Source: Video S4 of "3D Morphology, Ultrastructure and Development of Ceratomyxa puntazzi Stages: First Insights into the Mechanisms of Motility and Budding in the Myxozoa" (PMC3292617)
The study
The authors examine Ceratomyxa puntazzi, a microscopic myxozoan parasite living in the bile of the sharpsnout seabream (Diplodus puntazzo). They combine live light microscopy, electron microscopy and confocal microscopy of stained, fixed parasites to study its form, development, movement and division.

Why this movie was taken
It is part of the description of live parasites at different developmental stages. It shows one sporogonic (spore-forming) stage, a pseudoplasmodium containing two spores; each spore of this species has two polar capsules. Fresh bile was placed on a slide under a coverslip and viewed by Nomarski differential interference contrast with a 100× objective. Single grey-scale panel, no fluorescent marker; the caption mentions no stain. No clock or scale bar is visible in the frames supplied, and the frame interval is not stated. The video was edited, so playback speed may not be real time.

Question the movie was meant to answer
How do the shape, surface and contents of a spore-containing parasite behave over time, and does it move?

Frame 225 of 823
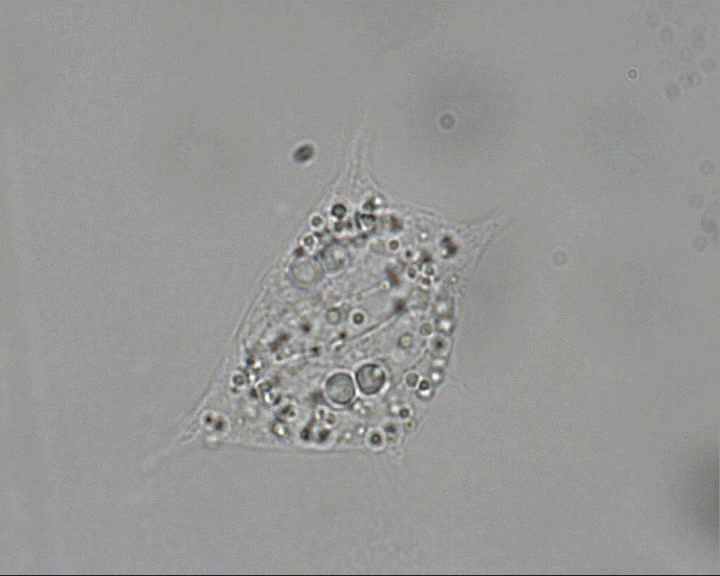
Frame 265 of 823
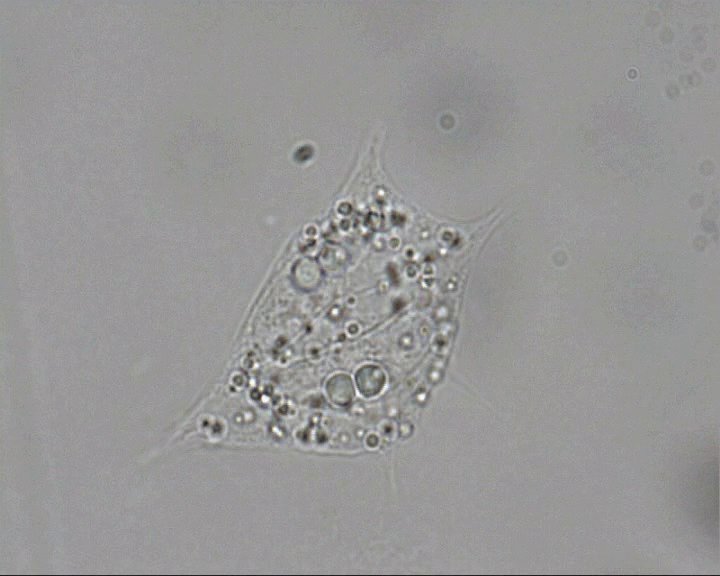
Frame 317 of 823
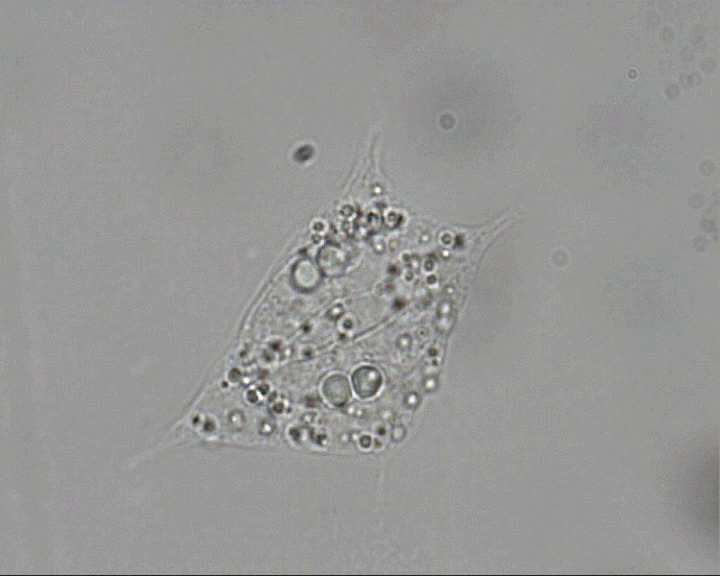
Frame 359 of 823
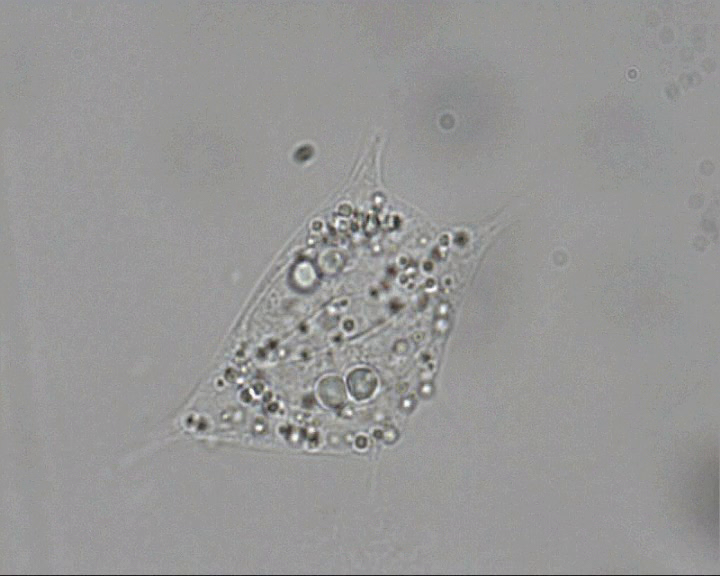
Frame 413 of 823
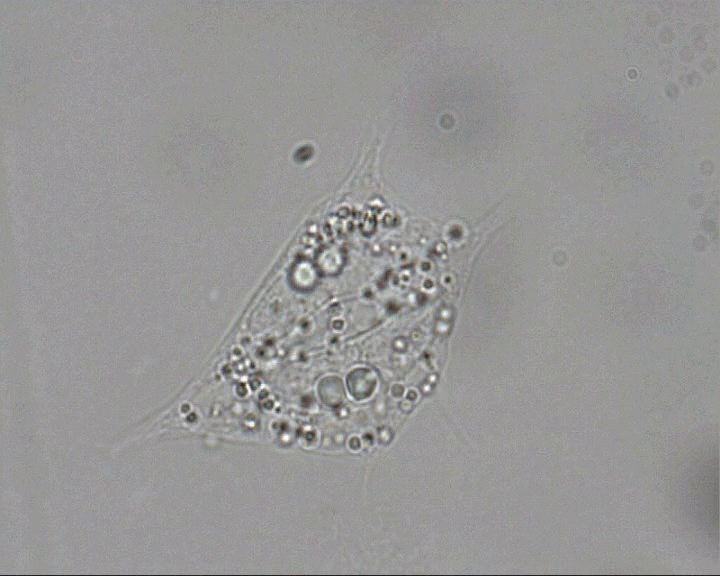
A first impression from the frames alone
Capsule contrast changes capsule by capsule in a fixed order across both spores. After the refocus, the upper-left capsule gains a dark surround and bright centre by about 265-359. Its partner follows by about 400-413. In the lower spore the left capsule softens by about 511-541 and the right by about 623-635. The lower-left capsule then begins a dark-rimmed stage by about 729-823, resembling the upper capsules earlier. The order (upper before lower, left before right within each pair) looks like a sweep across the body, not four independent changes. Inference: the cell may be slowly thickening or tilting as its cortex contracts, lifting the spores through the focal plane. Slow focus drift meeting capsules at different depths, or a change in capsule refractive index, would also fit. Slide material looks constant, but its already blurred parts would be insensitive to a small drift.

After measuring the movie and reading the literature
Spore capsules shift in depth after a refocus
In one live fish parasite, all four spore capsules change appearance one after another, partly because the microscope focus changed part-way through and partly, it seems, because the capsules then slowly changed depth while debris outside the cell stayed the same.

What is missing comes first: no z-stack and no in-focus bead, so depth cannot be measured here. Everything below rests on one cell with four capsules.

The parasite in Video S4 carries two spores, each with two refractile polar capsules. The first reader saw the capsules change contrast one by one and suggested a sweep across the body. All four do change, in the reported rank order, but not as an even sweep.

Each capsule moves from a dark core with a bright surround towards the reverse, as refractile spheres do when passing through focus (established optics). Contrast changes sign at frame 215 (upper left), 221 (upper right), 237-327 (lower left) and 695 (lower right). Only the upper two reach the full bright-core stage, and the course is not monotonic.

Three of the four crossings belong largely to one event. At frames 211-243 both spores, the mid-body and debris outside the cell reach half-change within six frames of each other. The debris pattern is replaced in place while the rest of the background stays. This is most simply a refocus or a lift of the slide.

The reader relied on stationary marks to argue that focus was constant. Five of five recur at the same pixels in Videos S1 and S2, so they are dirt in the optical path. The debris is a better control because it responded to the refocus.

After frame 245 all four capsules change further, by +81, +85, +22 and +30 grey levels. The debris shows no further movement along its refocus direction (projection -0.02 to 0.00), and its remaining change, 0.59 against 3.39, is only slightly above plain background (0.28-0.49). Slow focus drift alone therefore fits poorly. I infer that the capsules moved in depth relative to the slide.

Some evidence is weaker than it first looked. Excluding the capsules, bright-centred droplets in the upper half rise only from about 5 to 10. A stuck particle changed at 300-400, when the cell edge crossed it, and is nearly steady later. The debris is faint and the video compressed. Cause is untested, and contraction is not supported because projected area is flat.

No other movie shows live capsules. The source says only that this stage is less motile, more rigid and has extensions and small moving filopodia; Figures 1, 2, 3, 7 and 8 show no time course. Rotation on the spot is known in Sphaerospora molnari. What remains new is a possible slow reorientation in one late-stage cell: mostly ordinary optics, of low interest without a z-stack.

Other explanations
1. Slow instrument focus drift explains the change after frame 245 (about 17%). For: common direction in 4 of 4 capsules; stuck particle changes at 300-400 (though the cell edge crosses it); debris change 0.59 slightly exceeds background. Against: zero projection on the refocus direction; LR changes almost three times as much as at the step. A different response direction at larger defocus, or compression hiding change, keeps it alive.
2. Change in capsule contents or refractive index (about 6%). For: capsules behave individually, and Figure 7A shows capsules of one plasmodium at different maturity. Against: the sequence looks like defocus of refractile spheres (established optics), part of it coincides with the refocus, and no filament release is seen. Not separately tested; droplet evidence against it is weak.
3. Programmed wave across capsules (about 2%). Against: 3 of 4 cross around the refocus, LR some 400 frames later although it lies beside LL.
4. Droplets streaming over capsules (about 2% as main cause); may explain UR fluctuations.

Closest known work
Nearest biology opened: PMC5159882 (passages): Sphaerospora molnari blood stages rotate on the spot by membrane folds. Same: a myxozoan cell reorienting without travelling. Differs: fast, non-directional, blood stage before spores.
PMC3292617 (source, passages opened): same movie; reduced motility and rigidity, not depth.
PMC3104330 (passages): depth of small particles from multi-focal images. Same: appearance encodes depth. Differs: several focal planes at once.
Not opened, listing only: other Ceratomyxa species descriptions (e.g. PMC11486459, PMC12837322).
Left as new, if real: slow depth change of spores in one late two-spore stage. Seven searches found no report of it; the search covers titles and abstracts only.

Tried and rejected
Fixed dots and rings as focus reference: optical dirt. A check had wrong mark coordinates; mark values discarded. A check droplet counts: superseded by a check with capsules excluded, which weakened the effect. Stuck particle before about frame 400: cell edge and droplets cross it, so its capsule correlations are not used. Sideways debris displacement: rejected. Spore spacing as tilt (about 124 to 112 px): rests on hand anchors. Contraction: area flat.

